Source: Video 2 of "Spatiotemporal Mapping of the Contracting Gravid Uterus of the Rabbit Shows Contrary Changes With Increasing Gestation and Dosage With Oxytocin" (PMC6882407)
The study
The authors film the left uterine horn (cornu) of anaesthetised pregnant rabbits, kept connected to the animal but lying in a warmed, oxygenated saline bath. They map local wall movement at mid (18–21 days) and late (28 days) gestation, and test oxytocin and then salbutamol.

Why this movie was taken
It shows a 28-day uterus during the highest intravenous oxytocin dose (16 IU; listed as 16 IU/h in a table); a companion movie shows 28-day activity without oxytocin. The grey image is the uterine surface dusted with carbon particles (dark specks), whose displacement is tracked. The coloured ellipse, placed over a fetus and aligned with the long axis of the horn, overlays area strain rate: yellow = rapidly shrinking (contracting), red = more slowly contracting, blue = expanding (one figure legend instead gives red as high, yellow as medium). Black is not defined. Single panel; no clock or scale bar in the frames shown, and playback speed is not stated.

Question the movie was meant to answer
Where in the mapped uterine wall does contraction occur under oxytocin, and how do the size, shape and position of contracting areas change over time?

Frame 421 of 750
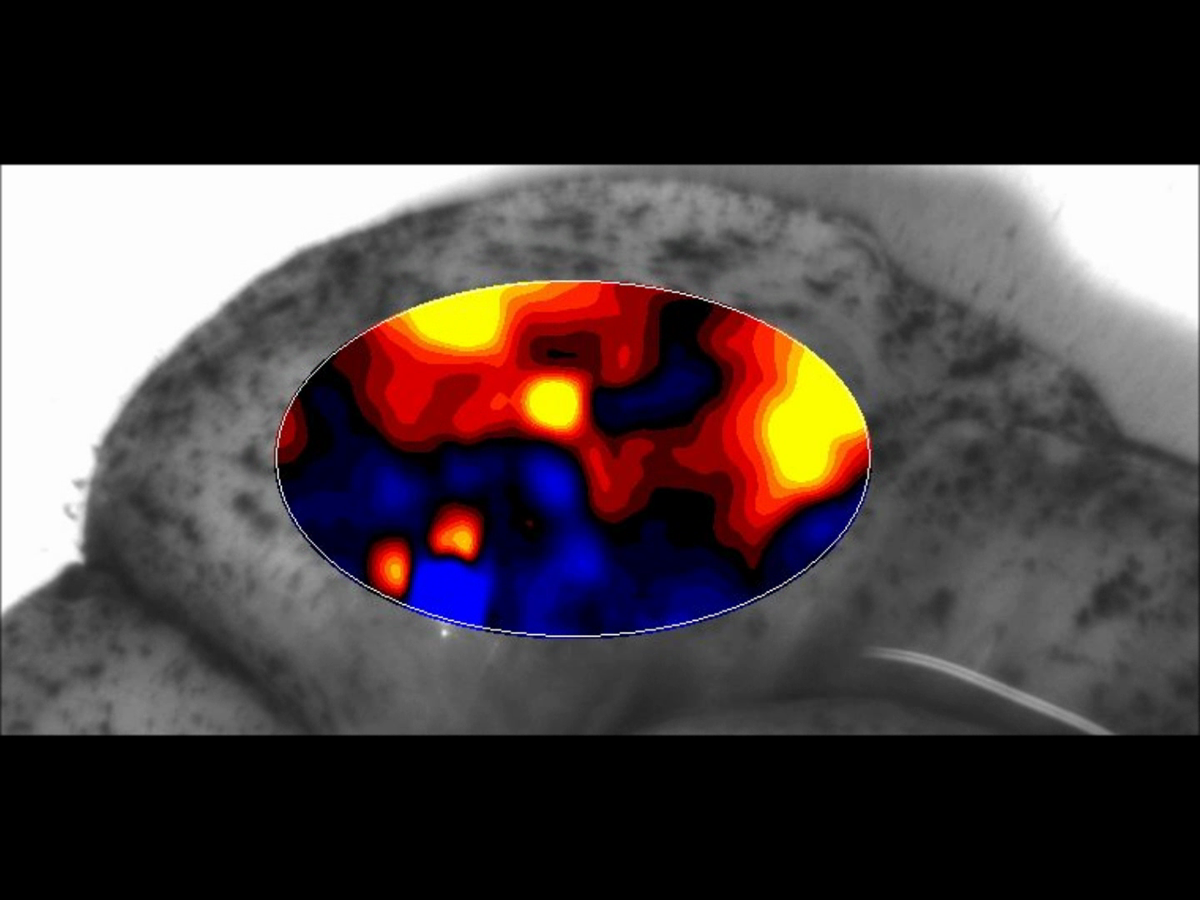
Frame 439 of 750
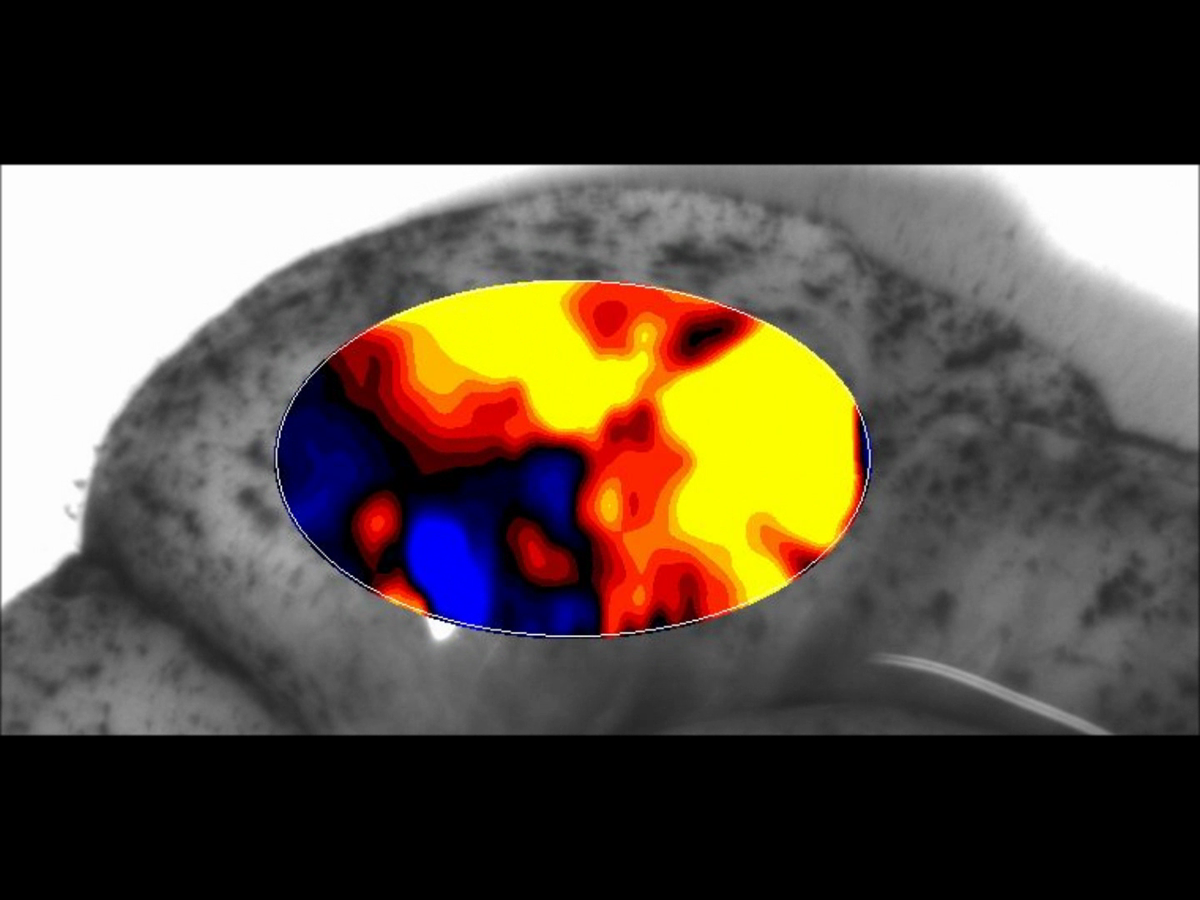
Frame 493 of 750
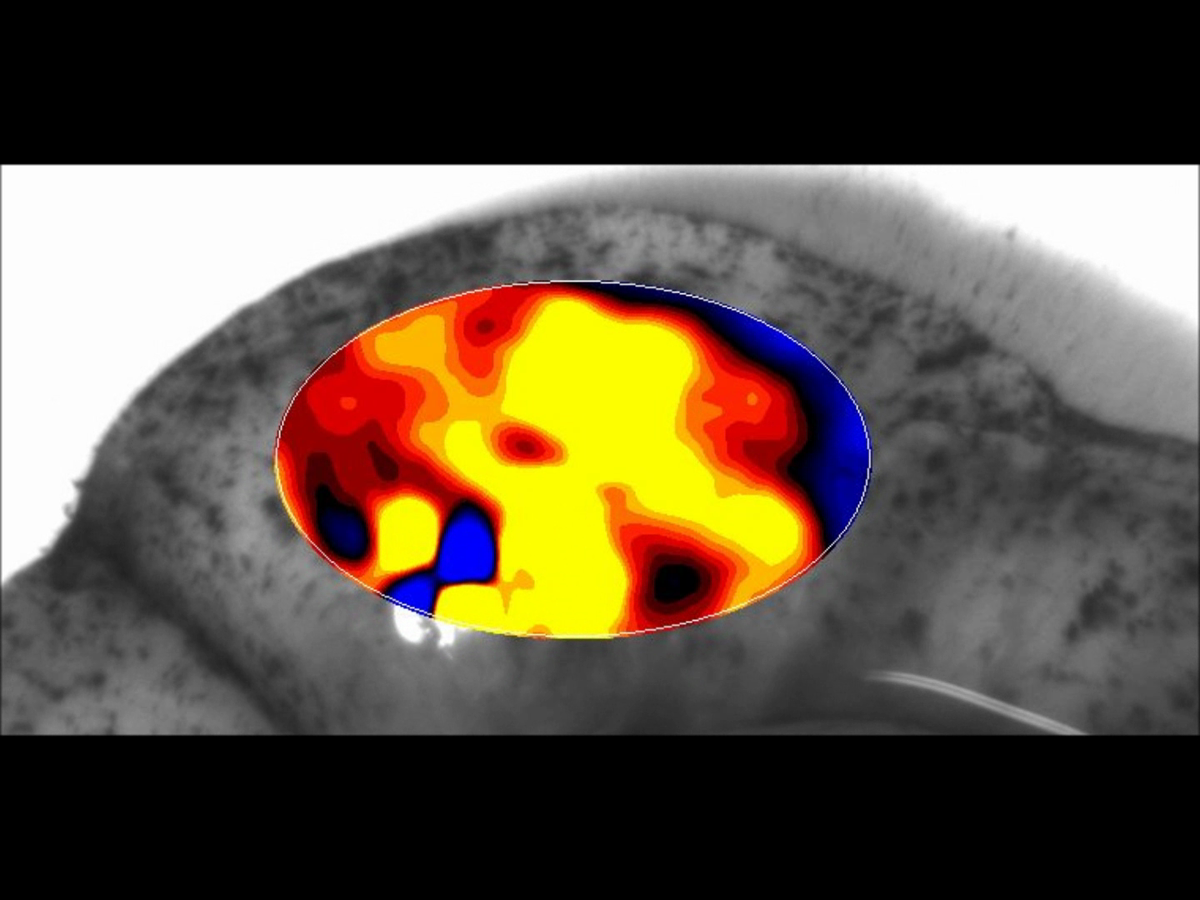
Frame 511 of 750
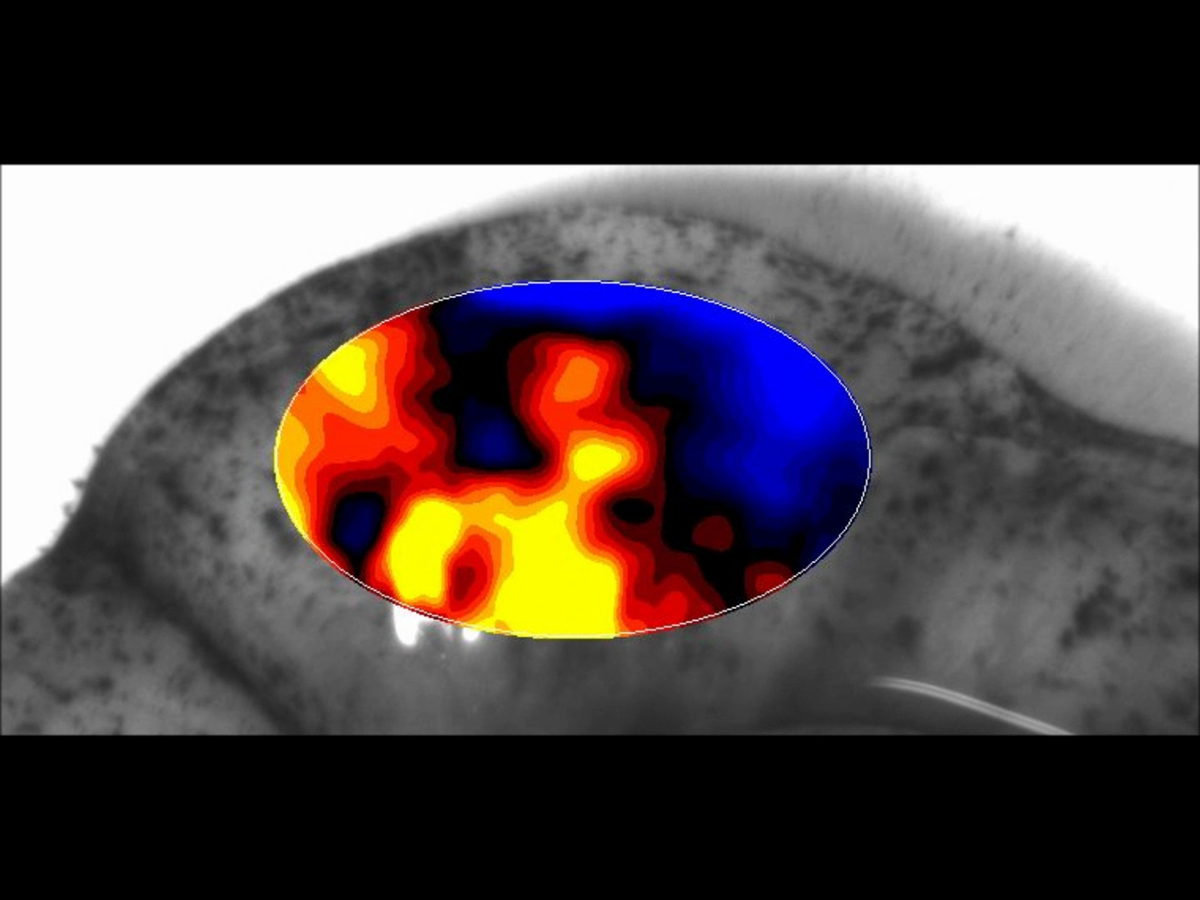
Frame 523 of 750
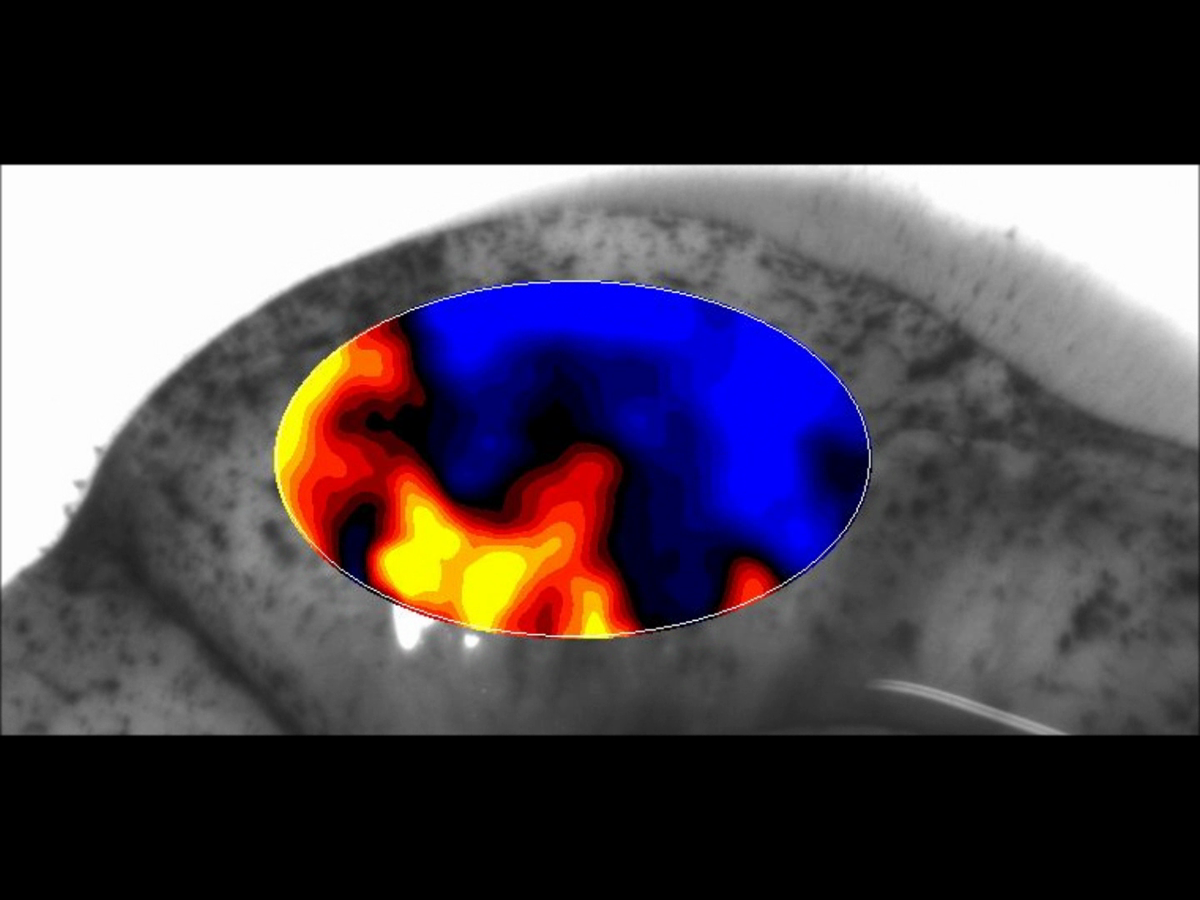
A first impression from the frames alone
Contraction may travel a full loop around the mapped wall, joining the second and third episodes into one re-entrant event. Seen: fast shortening builds at the narrowing end (421-447) and fills most of the wall. It persists longest on the opposite margin (511-532), then at the rounded tip (541-596). It passes to the leading margin by a connected arm (613-617), moves along that margin (631-655) and returns to the narrowing end (681-745), where a second centre appears toward the opposite margin. The order keeps one rotational sense, and lengthening wall lies inside the path from about 541. My notes treated this as two contractions; the third may instead be a returning tail of the second. Established: circulating excitation has been recorded electrically in pregnant uterus of other species. Inference: the narrowing-end muscle had lengthened for well over 100 frames and could have recovered in time to be re-excited. Only one circuit is visible, parts of it look like fading and regrowth, and separate pacemakers or a wave winding around the unseen side of the horn could give the same order.

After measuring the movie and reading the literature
Contraction drifts half-way around, no proven loop
After one large contraction of an oxytocin-treated pregnant rabbit uterus, a leftover patch of shortening shifted half-way round the filmed wall, but the large contraction itself had spread in both directions, so this film does not show one wave going all the way round and re-exciting its starting point.

The question was whether the second and third contractions are one wave that circles the mapped wall and re-excites its starting point. The tests that would settle it, electrodes in the wall, a view of the far side and a longer film, cannot be run. What can be tested went mostly against a full loop: 0 of 1 candidate events completes one.

The film holds 125 maps, 0.2 s apart by match of the control movie to Figure 7A, so the supposed lap takes 10.8 s. The maps are sound in the large: area change measured from specks outside the overlay follows them with r = 0.97.

The early half is not a one-way path. In 9 of 9 combinations of ring and threshold, the contraction starts at both the narrowing end and the leading margin, runs down both sides and reaches the wall near the tip last. The 'opposite margin, then tip' stage is mostly wall that is slowest to stop. Phase winding is zero through the first 26 maps in all three rings. The same measure finds a synthetic lap placed in the same window, although a weak lap can score as low as the real data over the whole window.

The late half is real. From frame 595 shortening moves from the tip along the leading margin to the narrowing end, silent for about 6.4 s. At a low threshold onsets are in order in 2 of 3 rings, which favours slow propagation. At a higher threshold the path breaks at the leading margin in 3 of 3 rings, which favours separate patches. Angular travel exceeds surrogates in one ring only (p = 0.016, uncorrected) and winding does not. I leave this choice open.

The direction is not a fixed property. After the first contraction in this movie the remnant moved the other way, and the control without oxytocin has a comparable opposite drift. The narrowing end starts at 8.8-9.6 s intervals throughout, close to the spacing of bands in Supplementary Figure 3, so its third start needs no loop. This is an inference from two intervals.

The paper describes merging and fragmenting patches without a pacemaker and cites re-entry only from electrical work. Figure 7B shows another oxytocin contraction in a different order. Electrical re-entry in uterus is already in print.

Verdict: a seen half-circuit drift of leftover contraction, cause untested; full re-entry unlikely (about 6%). This applies to one clip from one animal.

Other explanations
1. Full re-entry from f421 to f745: about 0.06. For: late order, lengthening wall inside the path, about 6.4 s gap at the narrowing end (f481-673). Against: two-sided start, no winding before f577, no second lap.
2. Late half is one slow wave, tip to leading margin to narrowing end: about 0.4 (within the best explanation). For: ordered low-threshold onsets in 2 of 3 rings. Against: pause and weakening near 75-82 deg (f637-667), breaks at 0.6 in 3 of 3 rings; a finer unsmoothed sector count puts 45-60 deg (f661) before 75 deg (f673), but this reversal is not seen with the smoothed wider sectors of a check.
3. The narrowing-end patch is a new focus or enters from outside the ellipse: about 0.3 (also within the best explanation). For: specks outside at 30-45 deg contract from f643, inside from f661-667. Against: outside estimates reach over 30%/s near the curved edge and are not reliable sector by sector.
4. Passive shift of tissue as contents move, no activation front: about 0.15 alone. For: whole-ring area change stays slightly on the expanding side f600-745 while patches move. Untestable here.
5. Wave round the hidden side: about 0.06; untestable here.
6. Tracking artefact: unlikely overall (r = 0.97). Glints up to about 260 px lie beside the opposite-margin limb at f481-529; small-scale variance is highest there (0.18 against 0.11-0.14) but hardly rises with glint (0.20), so contamination of that limb is possible, not shown.

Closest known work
Nearest opened: PMC7376519, ex vivo human non-pregnant uterus; electrical events with re-entries and circulation as well as plane waves. Same idea; differs in being electrical, another species and not pregnant. It cites Lammers 1997, 'Circulating excitations and re-entry in the pregnant uterus', the closest precedent, not open here and known by title only.
PMC4368634 (opened): simulated uterine tissue with transient spirals of about 1 s period; here the supposed lap takes 10.8 s.
PMC6046083 (opened): rat term uterus; activity starts mostly at placental-bed zones, less often at the ovarian end, which favours several foci.
PMC6882407 (source, opened): patch merging and decay.
Left as new: only the description of one mechanical half-circuit drift in one clip.

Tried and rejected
Dense optical flow on both movies at full setting returned nothing; rerun lighter on the main movie. Local outside strain, by flow and by speck matching, was unreliable near the curved edge; only the whole-ring check is treated as firm. My first claim that the late order is broken between 75 and 45-60 deg was not robust and is withdrawn as evidence. Organ drift is at most about 8 half-resolution pixels at sampled times in f541-745, about 1 mm (scale inferred from the 695 mm2 ellipse). Corrupted frames 73-85 lie outside the window. Searches found no mechanical rotating wave in uterus.

